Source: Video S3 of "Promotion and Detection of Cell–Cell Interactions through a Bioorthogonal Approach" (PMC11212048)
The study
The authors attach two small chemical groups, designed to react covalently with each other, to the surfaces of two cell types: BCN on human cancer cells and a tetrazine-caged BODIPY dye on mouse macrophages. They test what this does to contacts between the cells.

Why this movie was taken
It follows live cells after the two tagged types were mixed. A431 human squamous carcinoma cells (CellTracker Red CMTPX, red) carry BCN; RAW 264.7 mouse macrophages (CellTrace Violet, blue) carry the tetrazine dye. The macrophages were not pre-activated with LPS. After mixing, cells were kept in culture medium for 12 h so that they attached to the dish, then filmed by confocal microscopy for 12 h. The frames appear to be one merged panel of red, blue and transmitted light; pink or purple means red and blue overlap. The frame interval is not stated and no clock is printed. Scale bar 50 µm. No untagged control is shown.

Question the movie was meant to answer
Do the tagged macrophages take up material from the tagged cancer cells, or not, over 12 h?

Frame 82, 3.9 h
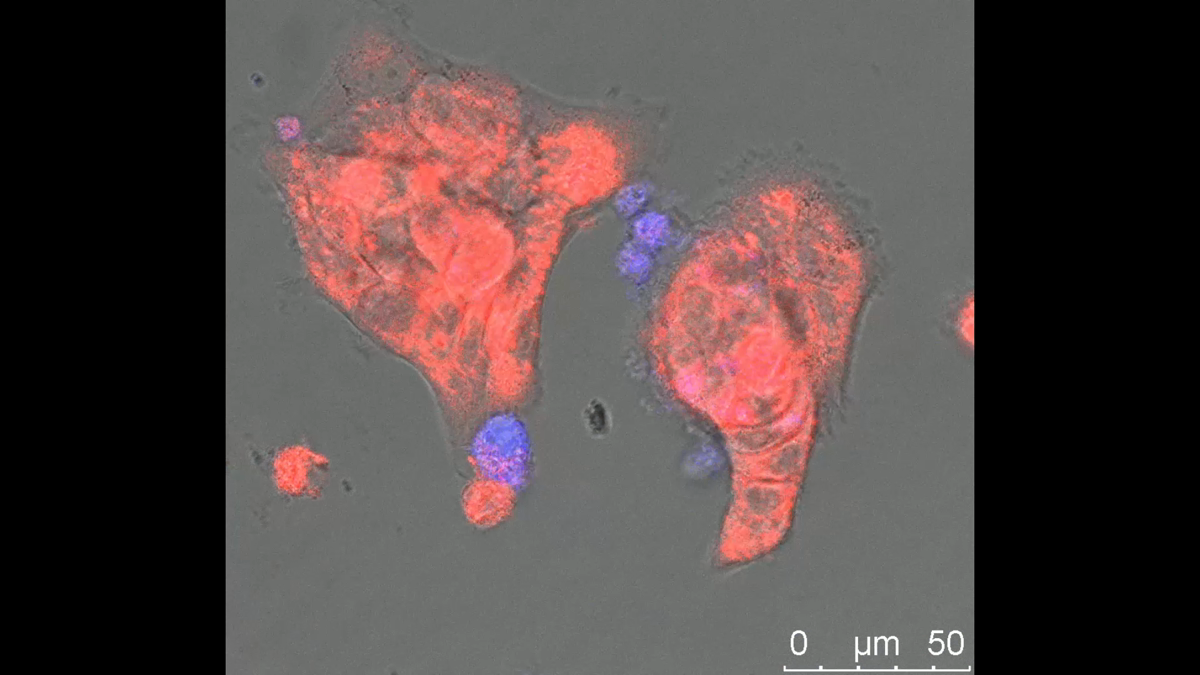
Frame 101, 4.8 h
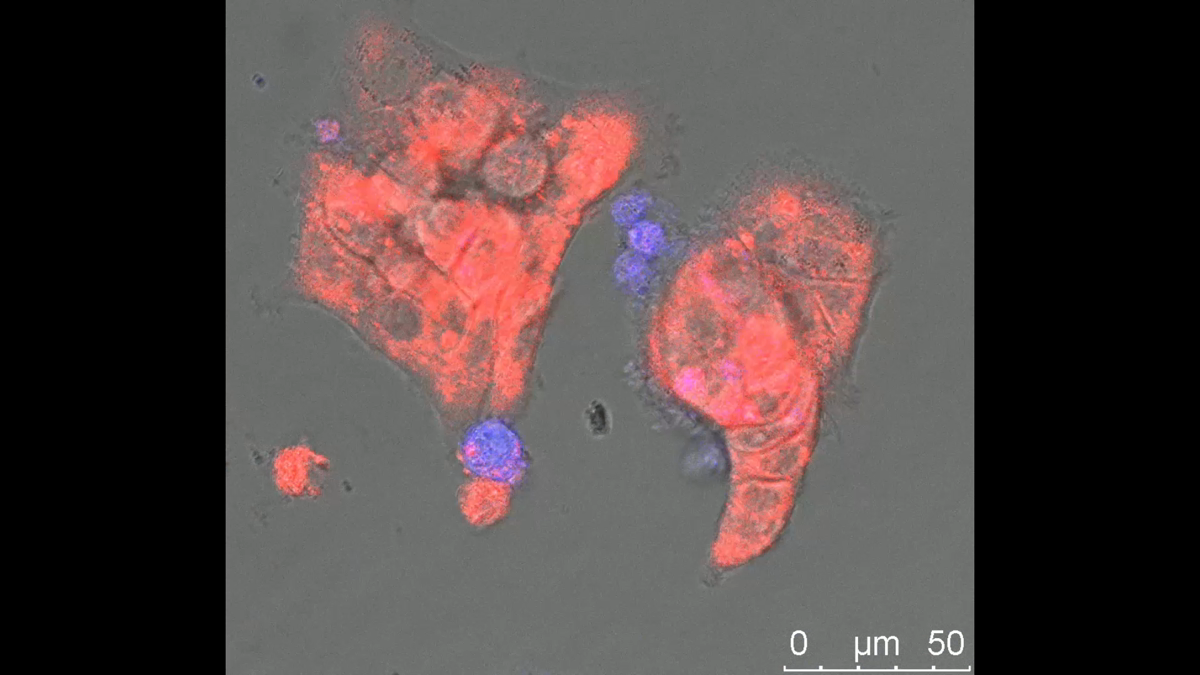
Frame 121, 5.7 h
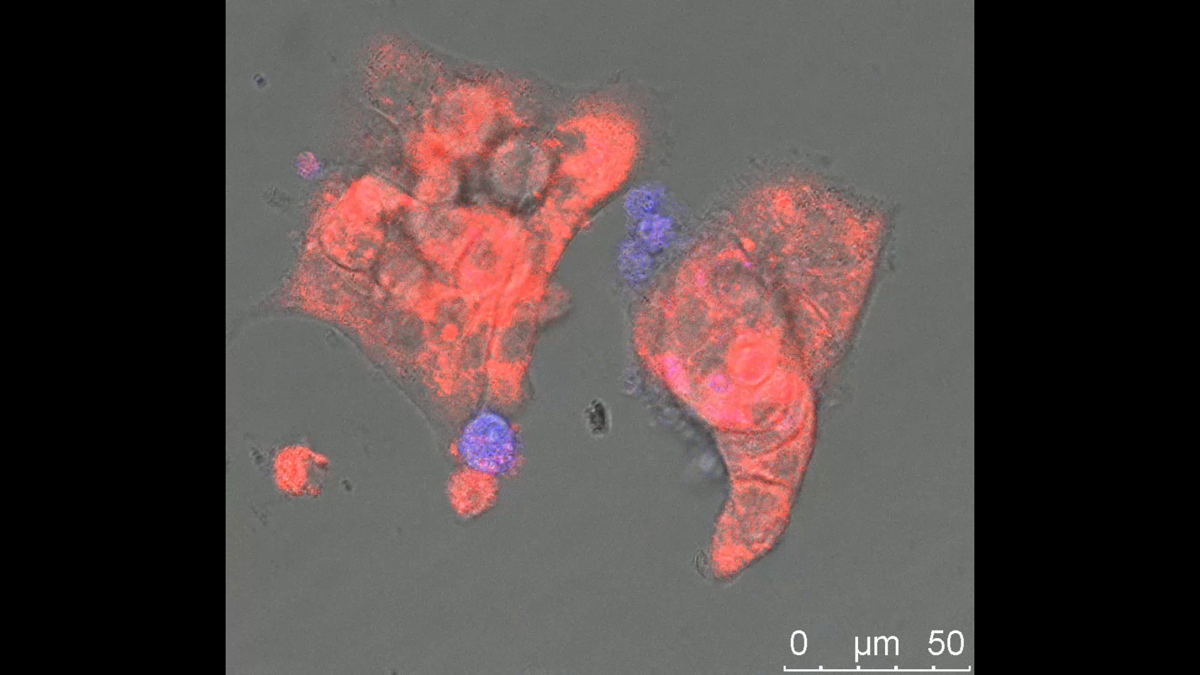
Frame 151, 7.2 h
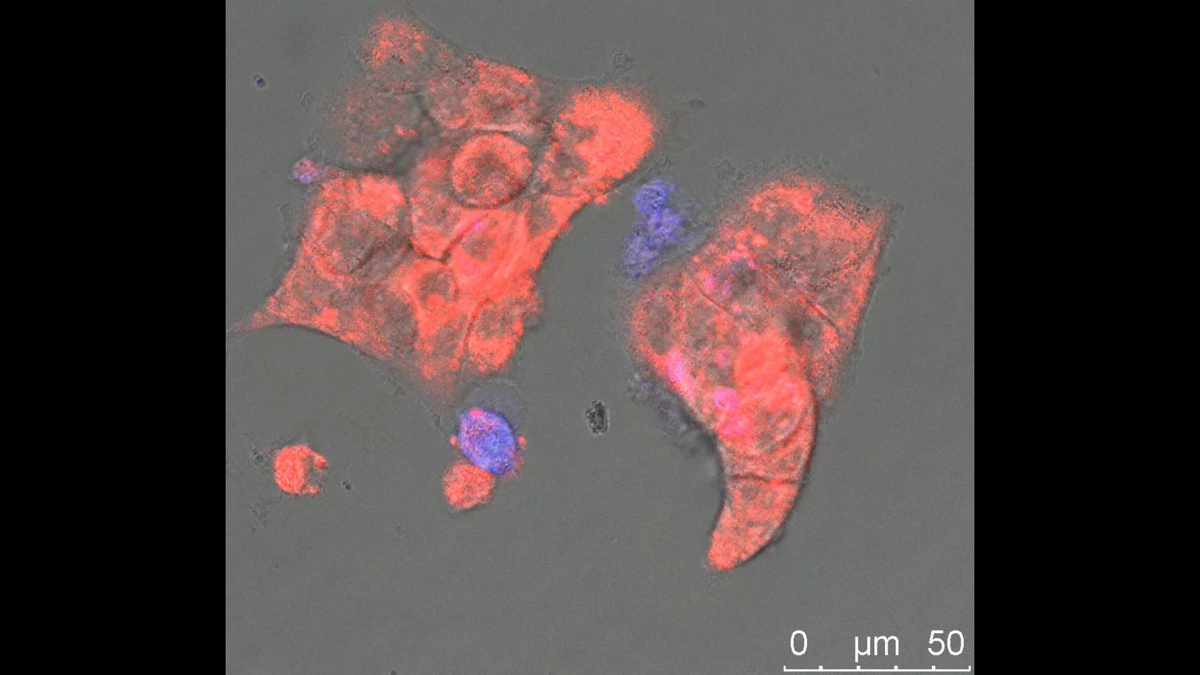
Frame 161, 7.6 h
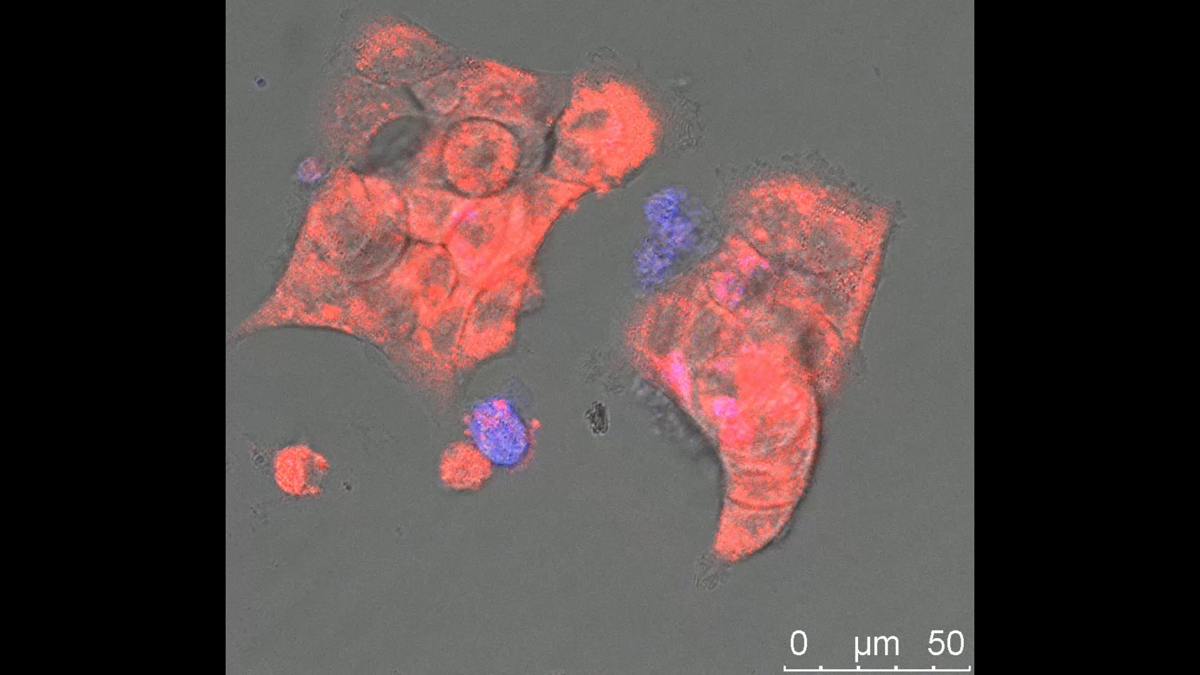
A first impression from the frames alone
Violet material accumulates in crescents beside dye-poor, nucleus-like centres inside an A431 island. Seen: faint double-labelled patches become compact bright bodies from about 3.4-4.8 h. A second cluster appears near the top at about 7.2-8.6 h and forms an arc around a dye-poor round centre at 9.6-11.3 h, then looks less ordered by 12.0 h. Known: both tracers bind covalently inside cells, so dual label implies mixed material or optical overlap. Inference: A431 cells may be internalising macrophage debris or vesicles and gathering it near the nucleus as late endosomes often do. A macrophage full of tumour dye inside the island would look similar. The multifocal pattern and the arc around a centre make simple random overlap less attractive, but a slow focus change could exaggerate the rise.

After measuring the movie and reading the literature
Macrophage dye seen inside one cancer-cell island
In a film made to show macrophages eating cancer cells, three lasting patches of the macrophages' violet dye appear within one cancer-cell island, one of them curved around a dark, nucleus-like centre; this suggests, but does not prove, that cancer cells hold macrophage material.

The film was meant to show macrophages taking material from A431 cells, and in the lower left one does. The question here is the reverse, and the decisive tests cannot be run: there is no z-stack, no marker that assigns the owner, and no A431-only or untagged time-lapse.

What is seen is three lasting violet patches in the right island, followed through the film's 26 distinct fields. Two are compact middle bodies of about 5-8 µm. The third, near the top, starts as small spots at f97-137, merges by f178 and then partly surrounds a dye-poor centre. That centre is violet-free in 9 of 9 fields, with violet covering 100-240 degrees around it. So the crescent is one patch of three.

The film supplies one comparison. In the macrophage that has eaten red material, violet is strongest where red is poorest, in 7 of 7 fields. The upper patch is the opposite, which fits foreign material in an A431 cytoplasm better than an intact laden macrophage. It says nothing about the two middle bodies, whose owner stays open. Violet does not follow red, so bleed-through is unlikely. The left island, equally red, has one small late interior spot.

'Accumulates' is weaker than it looks. Island violet roughly triples, and the upper patch rises about six-fold against the lower-left macrophage. But the middle bodies were already 0.54-0.69 as bright as that macrophage at the start, dipped, and ended at 0.77-0.90. An earlier body faded, one macrophage blurred away, the last field lost signal, and step changes partly follow reference macrophages. Uptake and change of plane cannot be separated. I put A431-held macrophage material at about 45%; entry, endosomes, a nucleus and any role of the tether are inference.

The other two movies are 30 min rotating stacks and cannot test repetition. The paper prints the patches in Figure 7a without comment; its SEM in Figure 7b does not show which cell contains which; Figures 7c, S9 and S10 do not settle it. Its 15 min interval conflicts with 26 fields in 12 h.

Macrophage material in cancer cells is in print (PMC10042539), as is leukocyte engulfment by cancer lines (PMC8325834). Only the setting would be new. A z-stack with human- and mouse-specific markers, tagged against untagged, would decide.

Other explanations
1. Focus change or cell rearrangement exposing existing bodies (about 28% as main cause of the rise; may coexist with the reading). For: the lower macrophage blurs away over f47-148 as middle bodies appear; an early body fades; the last field dims in island and upper trio; middle bodies were 0.54-0.69 of the reference at the start. Against: the lower-left macrophage sum stays at 242,000-334,000, and the upper patch rises about six-fold against it through several fields.
2. A macrophage or macrophage part in, above or below the island (about 19%). For: nearby macrophages, 5-8 µm bodies, up to 0.90 of macrophage brightness. Against: violet-free centre of the upper patch. For the two middle bodies this rival stands.
3. Bleed-through or autofluorescence (about 5%). Against: rho with red -0.14 to 0.01; the reddest pixels carry little violet (-2.4 to 3.8); the equally red left island shows one small late spot. Local autofluorescence is untested.
4. Cell fusion or other shared dye (about 3%): patchiness argues against even mixing.

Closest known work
NEAREST OPENED: PMC10042539 (passages only): human macrophages transfer mitochondria to breast cancer cells, likely by contact, at 0.84%; its text also cites earlier macrophage cytoplasm transfer to cancer cells. Same: direction, coculture, lasting donor material. Differs: mitochondrial reporter, other cells, no tether.
PMC8325834 (passages only): cancer lines BxPC3 and ICNI engulf heated leukocytes at 1.0-1.6%. Same: cancer cells taking in immune cells. Differs: whole blood leukocytes, no A431, RAW 264.7 or tether.
SEARCH OPENINGS ONLY: PMC9632905 (senescent tumour cells engulf cells); PMC12121793 (renal cancer cells gain immune surface protein by trogocytosis).
LEFT AS NEW: only the setting, A431 with RAW 264.7 joined by tetrazine-BCN, plus bulk violet dye arranged in an arc in one cell. Nine searches found no paper on that setting.

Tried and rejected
Bleed-through as main cause: rejected. Saturation and repeated frames: checked, not the cause. Violet counts in rotating stacks: unreliable, view-angle dependent. Lower macrophage as source of the middle bodies: not accepted, it visibly blurs out of focus. Intact macrophage in the upper patch: less likely from the centre test; not rejected for the middle bodies. Left-island violet sums in a check: mask took in neighbouring macrophages, replaced by interior spot counts. Earlier wording corrected: 'n = 1 island' is now strong in 1 of 2, weak in the other.

